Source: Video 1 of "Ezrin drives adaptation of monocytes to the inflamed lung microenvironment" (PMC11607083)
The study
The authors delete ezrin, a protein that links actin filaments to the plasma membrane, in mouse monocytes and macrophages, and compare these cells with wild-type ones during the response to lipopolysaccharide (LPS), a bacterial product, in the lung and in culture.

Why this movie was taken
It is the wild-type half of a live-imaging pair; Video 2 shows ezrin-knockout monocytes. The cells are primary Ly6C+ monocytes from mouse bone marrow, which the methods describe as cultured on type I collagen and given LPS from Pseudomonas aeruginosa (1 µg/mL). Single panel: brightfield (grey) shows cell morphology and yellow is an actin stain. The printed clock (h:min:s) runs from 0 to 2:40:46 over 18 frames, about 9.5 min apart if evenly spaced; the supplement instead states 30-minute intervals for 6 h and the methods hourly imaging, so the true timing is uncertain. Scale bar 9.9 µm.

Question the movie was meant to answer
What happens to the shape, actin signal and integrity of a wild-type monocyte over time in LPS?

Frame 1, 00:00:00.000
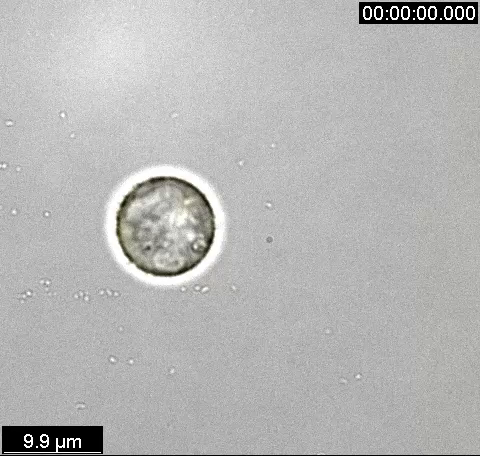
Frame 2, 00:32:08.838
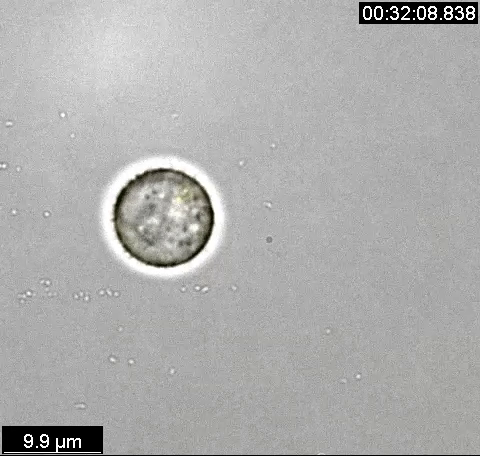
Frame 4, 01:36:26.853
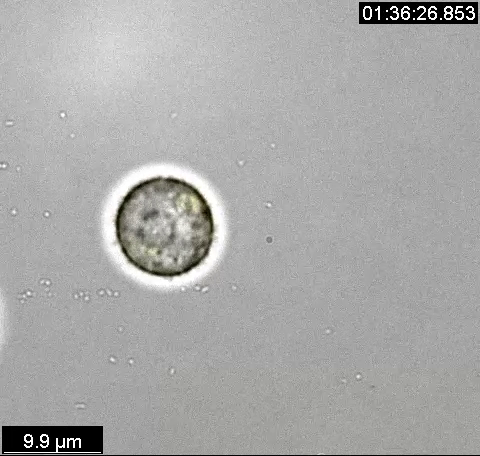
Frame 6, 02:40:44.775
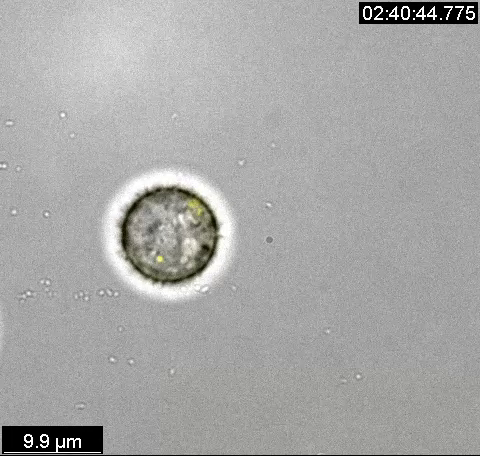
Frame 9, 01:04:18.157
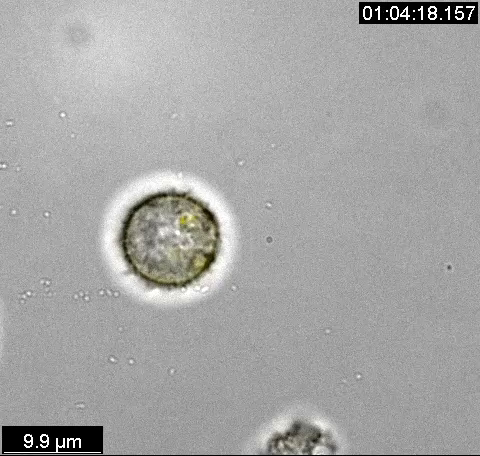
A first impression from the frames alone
The three clock runs share the same sub-second irregularities, so they are probably not three separate runs that add up to 8 h. Seen in the printed stamps: each stamp in the second run is about 0.70 to 0.76 s later than its counterpart in the first run (for example 01:36:26.853 and 01:36:27.608). Each third-run stamp is about 1.67 to 1.72 s later than the first (01:36:28.535). The uneven intervals repeat too: the third interval is about 0.6 to 0.9 s longer than the one before it in all three runs. Independent sequential runs would rarely reproduce that jitter. Inference: the stamps look like three sub-acquisitions (planes, channels or positions) of only six time points. The biology argues against the images being three planes of the same six moments. The ragged neighbour is present in frames 9 to 11 but absent from frames 3 to 5 and 15 to 17, substrate particles stay equally sharp, and the stain pattern continues from frame 6 to 7 and from 12 to 13. The likeliest reading is that stamps are mismatched to images. The order then still looks biologically continuous, but every rate and the 8 h total in the notes lose support.

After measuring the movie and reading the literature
Printed clock does not match the movie's images
In both movies of the paper the printed clock holds only six true time points, each stamped three times within two seconds, while the 18 pictures change as one long sequence, so no rate or time of cell death can be read from it.

Said first: the raw microscope file is not available, so the cause of the fault is untested, and blind ordering from the images recovered file order only partly (Spearman 0.88 in Video 1, 0.41 in Video 2).

The wild-type monocyte stays round, grows a spiky margin and gathers actin stain at its edge over 18 images. How long did that take? The printed clock runs from zero to 2:40:46 three times, tempting a viewer to add up 8 h.

The observation holds. In 6 of 6 cases the second-run stamp follows its first-run partner by 0.70-0.76 s, and the third by 1.67-1.72 s. The interval irregularities repeat to about 0.01-0.03 s though they vary by 0.3 s within a run; 0 of 200,000 simulated independent triplets matched. The knockout movie shows the same structure, so 2 of 2 movies. The stamps describe six cycles, 32 min 9 s apart, of three exposures.

The pictures do not. If they did, images six frames apart should match best. They do not in either movie (6 of 11 and 3 of 11 comparisons), whereas a synthetic triplet movie passes 11 of 11. Background falls in 17 of 17 steps and stain rises about 13-fold. A ragged cell seen in frames 9 and 10 is missing from frames stamped under two seconds away. The one knockout cell is whole in frames 2 and 8 and burst in 14, again under two seconds apart by the clock.

Two parts of the first reading need narrowing. Sharp specks barely move (about 0.03 px), so they may be fixed to the optics and say little about focus; that is inference. And shared jitter rejects three clocks, not three joined recordings given one copied stamp list. No restart in brightness favours one recording; 18 images equalling 6 x 3 stamps, and a weak match at frames 12-13 of Video 2, favour joining. I leave it open.

The paper does not settle it. Methods say hourly to 6 h, the legend every 30 min for 6 h: 7 or 13 frames, not 18. The burst between frames 13 and 14 would fall at 6.4-7.0 h with 32-min spacing or about 4.2-4.6 h if the movie spans 6 h. Counts in Fig. 7D are not tested here, and Fig. S9C could not be displayed.

This is a labelling artefact, not biology. The overall direction of change survives; rates, duration and rupture time do not. The nearest paper opened, PMC13686540, reports missing timestamps, not wrong ones.

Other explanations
1. Three independent sequential runs with valid clocks (8 h): under 2%. Against: shared jitter (0 of 200,000 simulations), and starts at 0.702 and 1.681 s, not zero. This rejects the clocks, not joined recordings sharing a copied stamp list.
2. Images are three planes or channels of six moments: under 2%. Against: lag-6 test fails in 2 of 2 movies while its control passes; monotonic background; neighbour cell in frames 9-10 only; knockout cell intact in 2 and 8 but burst in 14, all stamped <2 s apart. Halo outer radius grows 61 to 69 px with changes of at most 2 px at the block edges, unlike a plane jump.
3. Eighteen frames evenly spread over 2:40:46: under 3%. The clock resets twice; the images alone cannot exclude any spacing.
4. The first reader's speck-sharpness argument: specks are equally sharp (contrast 24.8-26.8), but they move at most 0.03 px as measured (about 0.05 px allowing for an estimator that under-read its control), over hours. They may be fixed to camera or optics, which would say nothing about focus; this is inference, and matching specks between movies was inconclusive.

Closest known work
PMC11607083 (opened by passages): source of both movies; states two conflicting intervals; stamp fault not mentioned where read. PMC13686540 (opened by passages), the nearest other paper: a reproducibility case study that found pixel size and timestamps absent and says this limits quantitative interpretation. Same class of problem; there stamps are missing, here they are present but wrong, in a different dataset. PMC8648560 (Micro-Meta App; keyword passages requested, no match for timestamp terms; abstract): general metadata reporting. Six searches, of titles and abstracts only, found no description of this fault. What is left as new is only the fault in these two movies.

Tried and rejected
Blind ordering of frames from image similarity recovered file order only partly: Spearman 0.88 in Video 1, 0.41 in Video 2. So the images reject the triplet reading but do not prove every frame's place. Video 2 background is not strictly monotonic (Spearman -0.988, 4 small rises) and its stain falls before rising. Speck-shift estimator under-recovered its control: 0.4/-0.7 px read as 0.27/-0.41 and 0.35/-0.46. Speck matching between movies was inconclusive; top score 0.736 came from the black stamp box edge. One script failed and was rerun. Periodic noise differences are the same in both movies, probably compression, unused. Halo measurement fails after rupture in Video 2 frames 14-18. My earlier draft named a garbled paper id; removed.

